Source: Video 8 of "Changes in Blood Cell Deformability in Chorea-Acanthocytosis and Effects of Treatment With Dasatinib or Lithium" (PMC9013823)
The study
Chorea-acanthocytosis is a rare inherited neurodegenerative disease (loss of VPS13A) in which some red blood cells, called acanthocytes, carry thorn-like protrusions. The authors use microfluidics to study the mechanics of blood cells from five patients and healthy donors, and follow patients given dasatinib or lithium.

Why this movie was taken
It is one of the example recordings for the low-stress shape analysis. Cells flow through a square channel 10 µm wide and about 5 mm long and are filmed over the last 435 µm or so. Each is sorted by eye as normal-looking or acanthocyte, and as keeping its resting shape or not. This cell is an acanthocyte; which patient and whether treated is not stated. Greyscale camera images; no fluorescent marker is mentioned. Top strip: the filmed channel (bar 20 µm). Below: enlarged view of the cell (bar 10 µm). The printed clock runs from 0 to 594 ms, about 2 ms per frame.

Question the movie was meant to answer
What shape does an acanthocyte have while it is carried along the channel, and does that shape change?

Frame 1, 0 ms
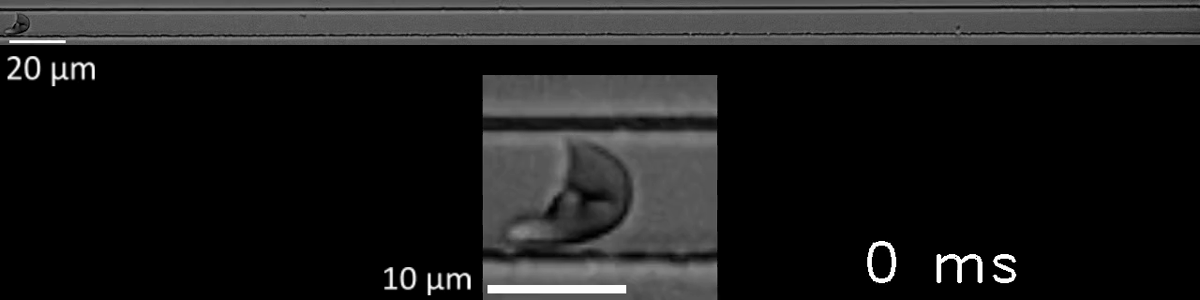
A red blood cell is essentially a bag of haemoglobin solution wrapped in a lipid bilayer, which is anchored to an elastic spectrin-actin network. It has no nucleus and more membrane than its volume needs, so a healthy cell can bend and fold easily through capillaries. In narrow channels such cells typically become symmetric parachutes or off-centre slippers, as drag at the walls and faster fluid in the middle pull on them. Acanthocytes carry thorn-like protrusions, and altered membrane-skeleton coupling probably affects how they yield. The experiment asks whether this one keeps its resting shape under low, roughly capillary-like stress.

The cell is already strongly bent as the clip starts, which fits its having travelled more than 4 mm of channel beforehand. It fills most of the 10 µm width, with a smooth convex front, a hollowed rear and one side drawn back into a tail beside the wall, so it resembles a lopsided parachute or slipper. Dark creases meet near a bright spot inside it, probably membrane folds or a protrusion seen face-on; no separate thorns stand out along the front. Without a view of this cell at rest, one frame cannot separate flow-induced bending from built-in deformity.

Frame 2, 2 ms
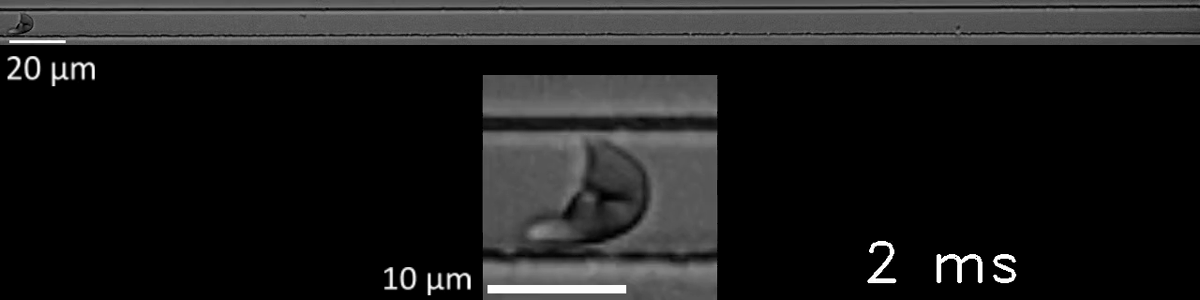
The acanthocyte is carried forward almost as a fixed shape, moving roughly 1.2 µm in 2 ms, or about 0.6 mm/s, a speed within the range reported for capillaries. Its rounded front, hollow rear and wall-side tail keep their proportions, and the creases and bright spot advance with the front rather than sliding across the cell. The slight straightening along the front's shoulder is too small to call a deformation.

There is no visible tumbling. Whether the membrane circulates around the cell cannot be judged over so short a step, and creases are poor markers for it, because membrane can slide through a fold that stays in place. The interval is also a weak test of stiffness: in other work, red cells take on the order of 100 ms to recover from bending, because membrane and haemoglobin viscosity slow them, so even a soft cell would barely change in 2 ms. The steadiness fits either flow forces balanced by the elastic membrane skeleton or a stiff, built-in shape. Only the longer passage could show slow rotation or reshaping.

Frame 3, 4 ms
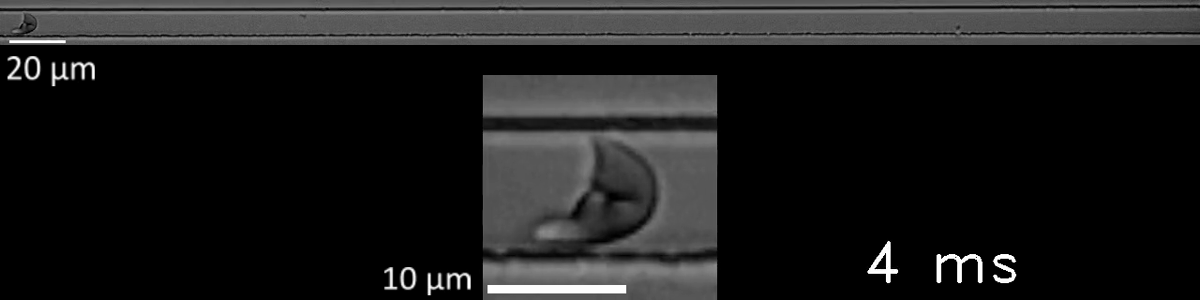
The acanthocyte is still being carried forward without reshaping. It advances about 1.2 µm along the wall, at the same speed as before, while the rounded front, hollow rear, creases and tail move together. The gap between the tail and the wall also stays the same, so the cell is not drifting sideways. A thin film of plasma or buffer there probably lubricates the cell. Its drag would pull backward on the tail side and help to maintain the asymmetry, if the lopsidedness is flow-induced at all.

Only a feature anchored to the membrane skeleton, such as a thorn, would reveal whether the membrane circulates as in a tank-treading slipper, and the bright spot beside the creases has not been shown to be one. Four milliseconds remains too short to tell stiffness from a steady flow shape.

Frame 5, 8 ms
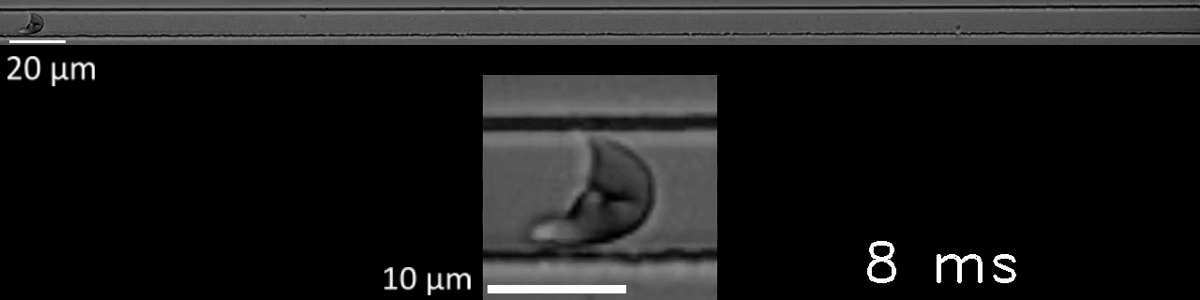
The acanthocyte travels on with its bent shape intact, covering about 2.5 µm in 4 ms, still close to 0.6 mm/s. The rounded front, creases and wall-side tail keep the same arrangement, and the bright spot stays beside the crease junction. The cell therefore shows no tumbling, and its main bend neither opens nor deepens measurably.

The rim opposite the tail stays about 4.6 µm behind the front, as at 4 ms, so drag near that wall is not visibly drawing it back and the whole cell is not turning.

The steady speed suggests that the driving pressure and drag remain balanced. Such balance does not show whether the skeleton is stiff, because a soft cell already moulded by the flow would also travel unchanged.

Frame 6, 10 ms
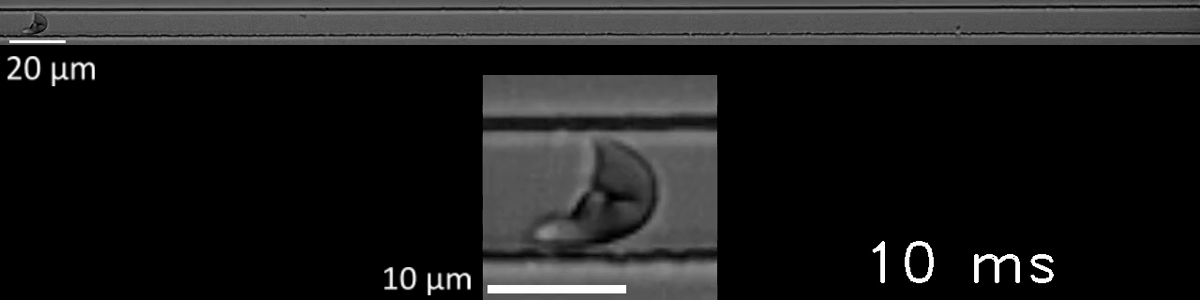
The acanthocyte is carried on with no measurable reshaping, moving roughly another 1.3 µm in 2 ms, which fits the earlier speed of about 0.6 mm/s. Its front-to-tail length, hollow rear and gap from the wall hold, and the creases still meet beside the bright spot.

The rim opposite the tail keeps its distance behind the front to within less than 0.1 µm, so there is no sign of drag-driven stretching on that side or a turn of the whole cell.

With no trend at that rim, nothing yet suggests that the flow is pulling the cell toward a new shape. Ten milliseconds is still short compared with the roughly 100 ms recovery time of red cells, so stiffness remains untested.

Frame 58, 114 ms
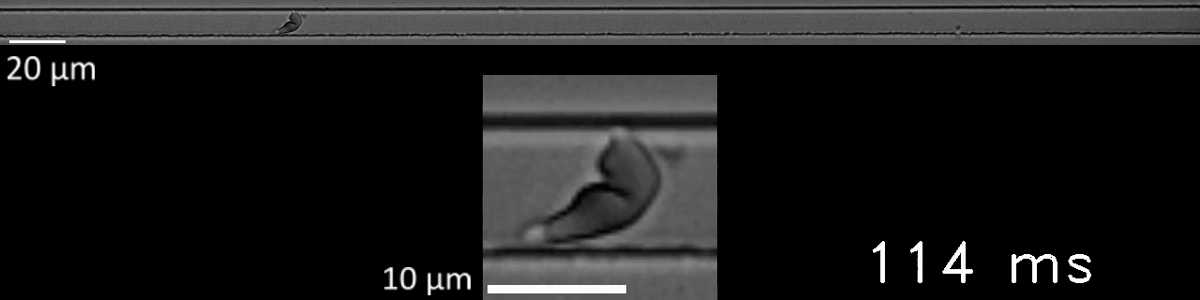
The acanthocyte now presents a different shape, so the rigid-looking passage of the first 10 ms did not last. The half-moon with its crease junction and internal bright spot has become a bent, two-lobed body with a deep notch at the rear and a single curved fold. The change was gradual: the bright spot was fading by about 66 ms and the rear was visibly notched by 84 ms. The wall-side tail is longer and more tapered, adding about 1 µm to the cell's length.

The flow may have refolded a compliant membrane, since about 100 ms is long enough for viscoelastic reshaping. Alternatively, the cell may have rolled about its long axis and shown another side of a fixed shape, which one projection cannot exclude. The convex front still leads and the tail keeps to the same wall, so no net end-over-end turn is evident.

The cell's speed has probably not changed. Between 72 and 114 ms it sometimes jumps ahead by exactly two to five normal steps, as if camera frames are missing, and moves at 0.63 mm/s otherwise. The real interval is then about 40 ms longer than the clock shows. The dark mark just ahead of the cell is a fixed channel speck, not a thorn.

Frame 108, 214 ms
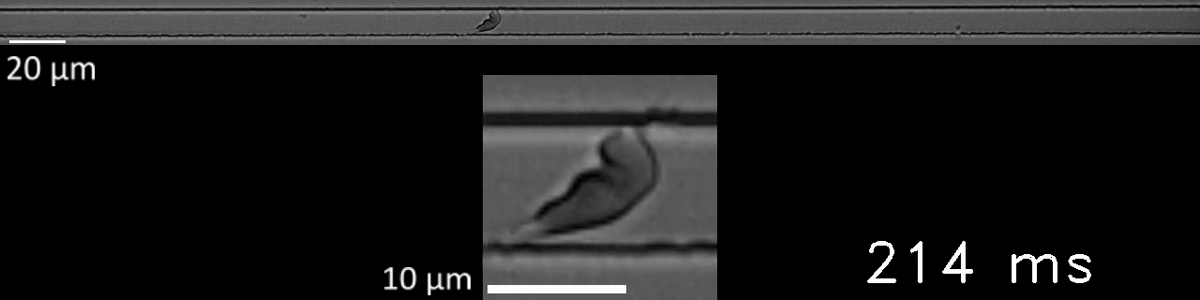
The acanthocyte has changed outline again, and fastest in the first half of this interval, so its shape in flow is not fixed. The deep notch that split it into two lobes at 114 ms has become shallower and has moved about 0.8 µm along the rear toward the wall opposite the tail. A second step lower on the rear edge moves the same way, staying about 2 µm from the first, so the rear now looks scalloped. The wall-side flank has lifted about 0.5 µm from its wall, leaving a finer, more pointed tail.

Features that travel together at fixed spacing are probably carried by the membrane or by the whole cell, rather than formed afresh as passing ripples. A slow roll bearing fixed ridges would do this. So would slow circulation of the membrane, since drag at the tail's wall would send rear membrane toward the opposite rim. Whether the scallops are thorns or folds is unclear. The convex front still leads and the tail stays on its side, which argues against net end-over-end tumbling.

The cell moves at about 0.65 mm/s, unchanged apart from one more recording gap at about 118 ms, so no flow pulse accompanies the change.

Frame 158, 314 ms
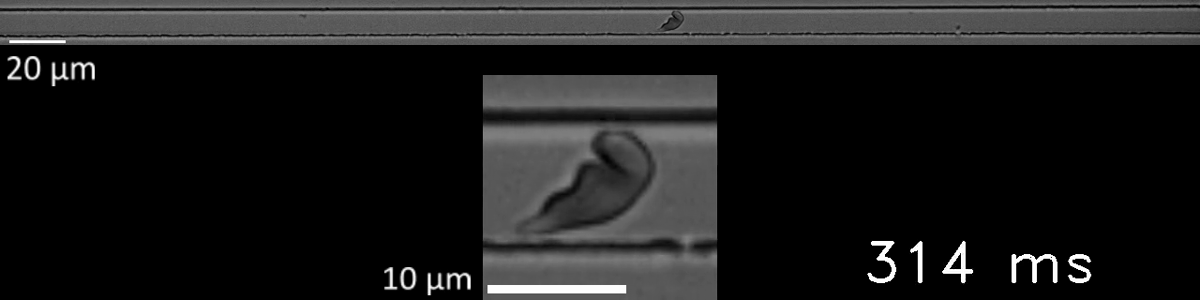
The acanthocyte has largely kept its slanted, tailed form over these 100 ms, so the reshaping seen earlier has slowed, but it has not stopped. The two steps along the rear edge have each shifted a further 0.3-0.4 µm toward the wall opposite the tail, still about 2 µm apart. The tail tapers toward the same wall, and its tip has lost most of its brightness. The rim at the opposite end now looks rounded and curled backward over a clearer notch, with a fold line inside the lobe, although a wall speck overlapping the rim at 214 ms may exaggerate the contrast.

The continuing drift suggests that the cell is still rolling slowly, or its membrane still circulating slowly, at roughly half or less of the earlier rate. Either would carry the notch toward the rim and expose the lobe. Drag near that wall could also be curling a flexible rim backward.

The cell averaged about 0.67 mm/s, essentially as before, so the slowing is not explained by a change in flow. It is consistent with an approach to a steadier, slipper-like shape.

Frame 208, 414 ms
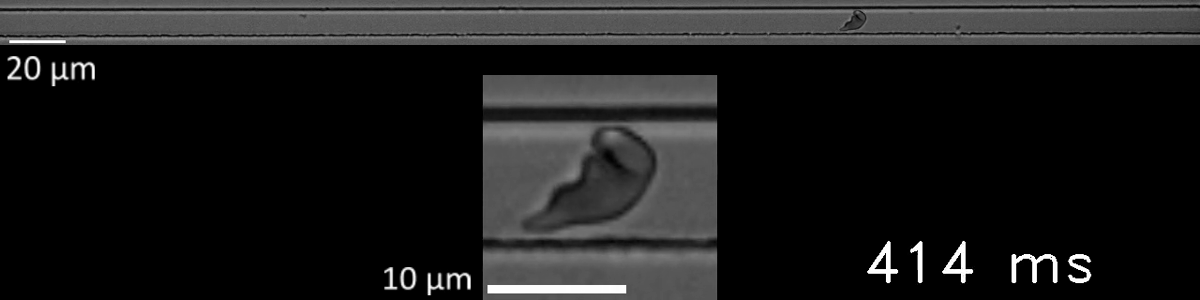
The acanthocyte keeps its slanted, tailed form but is still remodelling in detail, so it has approached a steady shape without fully settling. Its tail has become blunter, with a shallow hollow along its flank, and its lowest edge sits perhaps 0.1-0.2 µm farther from the wall. The opposite rim remains curled, but its internal fold is darker beside a patch that is becoming brighter, and the rear scallops look more angular. These features persist from 404 to 414 ms, so they are not flicker.

The two rear steps again shift together by about 0.3 µm toward the rim opposite the tail, and the upper one is flattening as it nears the lobe. This fits a slow roll about the long axis, which would also blunt the tail and alter the fold's contrast, or slow membrane circulation. Elastic recoil of the tail by the membrane skeleton could add to the blunting.

The cell averaged about 0.66 mm/s, unchanged, and its convex front still leads, again without net tumbling.

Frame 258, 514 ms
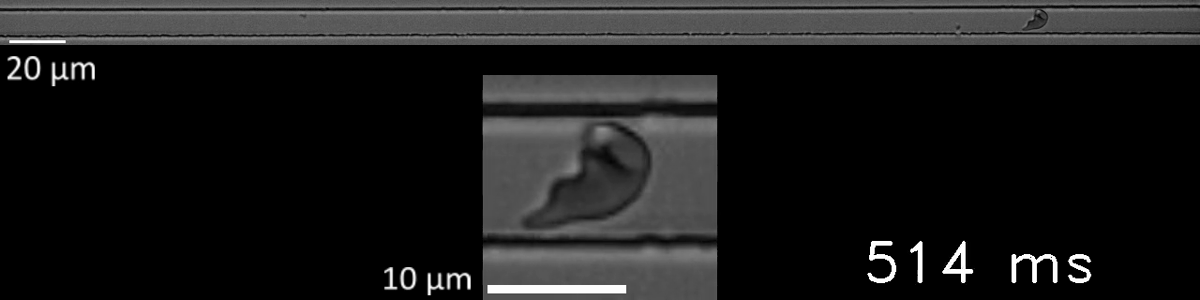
The acanthocyte is now close to a steady shape in the flow, and the reshaping that remains is mostly at its curled rim. There, the notch under the lobe has all but disappeared, so the lobe merges smoothly into the rear edge. The internal fold persists, and the patch beside it has brightened. The front-to-tail length is perhaps 0.4 µm shorter. This form holds from 504 to 514 ms.

The rim may be uncurling slightly as the membrane skeleton's elasticity balances wall drag. The notch had been moving toward this rim, however, so it may instead have been carried out of view by a slow roll or circulating membrane. The tail's gap from the wall has changed by little more than 0.1 µm.

The remaining lower step has moved only 0.1-0.2 µm toward the opposite wall, much more slowly than before. The roll or circulation is therefore dying away, as expected if the cell is settling into a preferred orientation or flow shape. The cell's speed is still about 0.66 mm/s.

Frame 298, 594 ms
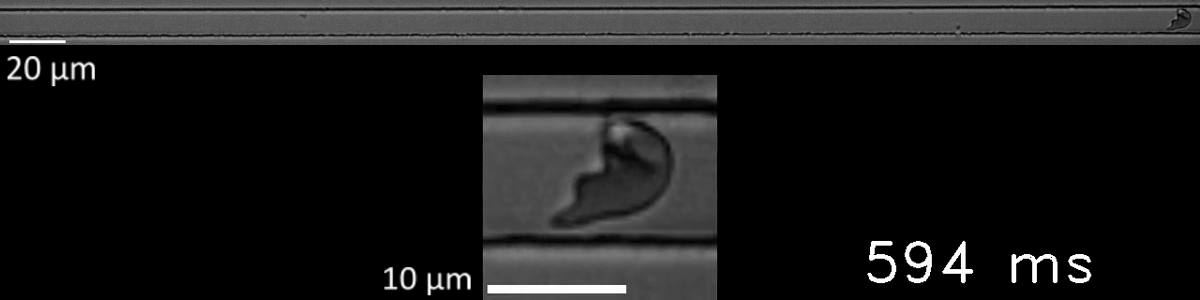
The acanthocyte reaches the end of the filmed channel in nearly the same slipper-like form, still making small adjustments along its rear. The corner midway along that edge has sharpened into a squarer step, and front-to-tail length is perhaps 0.4 µm shorter. Both hold from 584 to 594 ms. The curled lobe stays merged with the rear edge, its fold and tail gap persist, and its bright patch has strengthened further.

Slow elastic recoil of the membrane skeleton could shorten the cell and tighten its folds, although the last of a slow roll could do the same. The sharper step could be a thorn seen more edge-on, but a buckle would look similar.

Speed is about 0.65 mm/s, as it was throughout once the missing camera frames are allowed for, so both the fast reshaping and the late steadiness occurred under nearly constant flow. Overall, the rear features moved toward the wall opposite the tail, quickly soon after 114 ms and then ever more slowly, while the front and tail kept their places without net tumbling. That suggests some compliance or a slow roll, but without a resting view or a second viewing angle, flow-induced bending and built-in deformity cannot be fully separated.

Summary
A red cell in a capillary-sized channel is shaped by faster fluid at the centre, drag near the walls, and the elasticity and viscosity of its membrane skeleton. In chorea-acanthocytosis, where VPS13A is lost, the linkage of band 3 to the 4.1R skeleton complexes is altered and red cells deform less [PMC11983514].

This acanthocyte entered view already bent (0 ms), with a convex front, a hollow rear and a tail beside one wall, and held that form through 10 ms. By 114 ms it was two-lobed with a deep rear notch, and by 214 ms slanted and scalloped. From 314 to 594 ms it kept a lopsided, slipper-like form. Throughout, the front led and the tail kept to one wall, but notches and steps moved along the rear toward the opposite wall, ever more slowly. It showed no net tumbling.

The cell kept a nearly constant 0.63-0.67 mm/s. Between 72 and 120 ms it jumps by whole multiples of its normal step, so about 26 camera frames are probably missing and the printed clock runs about 50 ms short. About 4.5 mm of upstream channel would take roughly 7 s at this speed, so simple relaxation after entry is unlikely. Slow rolling, membrane circulation or a local disturbance fits better.

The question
The movie answers partly. It shows clearly that the carried acanthocyte has an asymmetric, slipper-like outline with a smooth leading front, a trailing tail and an irregular rear, rather than a symmetric parachute. The projected outline also clearly changes: compare 8 with 114 ms, then 114 with 214 ms. Later change is modest (314, 414 and 594 ms). The authors' supplement lists this clip among deformed acanthocytes.

It does not show how much of the change is true deformation, because an irregular cell rolling about its long axis could also change outline. A companion clip of an undeformed acanthocyte (Movie S6) shows how strongly turning alone can alter the outline, but there the thorns and the leading side change too. Nor does this clip show the resting shape. The rear scallops could be thorns or folds.

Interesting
1. The rear features travel as a set. Two steps stay about 2 µm apart while drifting toward the wall opposite the tail, at roughly 7-9 µm/s before 214 ms, 3-4 µm/s up to 414 ms and 1-2 µm/s at the end. The drift is secure. Slow rolling, or circulation driven by drag at the tail's wall, could cause it. In simulations, slippers in a narrow rectangular channel do not tank-tread [PMC6470855], so I lean toward rolling, with low confidence. A membrane-bound bead would separate these.

2. The tail tip is bright until about 180 ms and fades by about 260 ms, while a patch in the opposite lobe brightens from about 400 ms to the end. The two ends may have moved through focus as the cell rolled, or haemoglobin may have been redistributed. I favour rolling, with low confidence. Two-angle or quantitative phase imaging could test this.

3. The cell is lopsided at a low speed. In a 12 by 10 µm channel, symmetric croissants dominated below 5 mm/s [PMC10994673], so an asymmetric shape at 0.65 mm/s may reflect this cell's own irregular build. It is weak evidence, because simulations also give slippers at moderate flow [PMC6470855] and shape depends on how a cell enters. Stopping the flow would show whether the asymmetry and scallops persist.

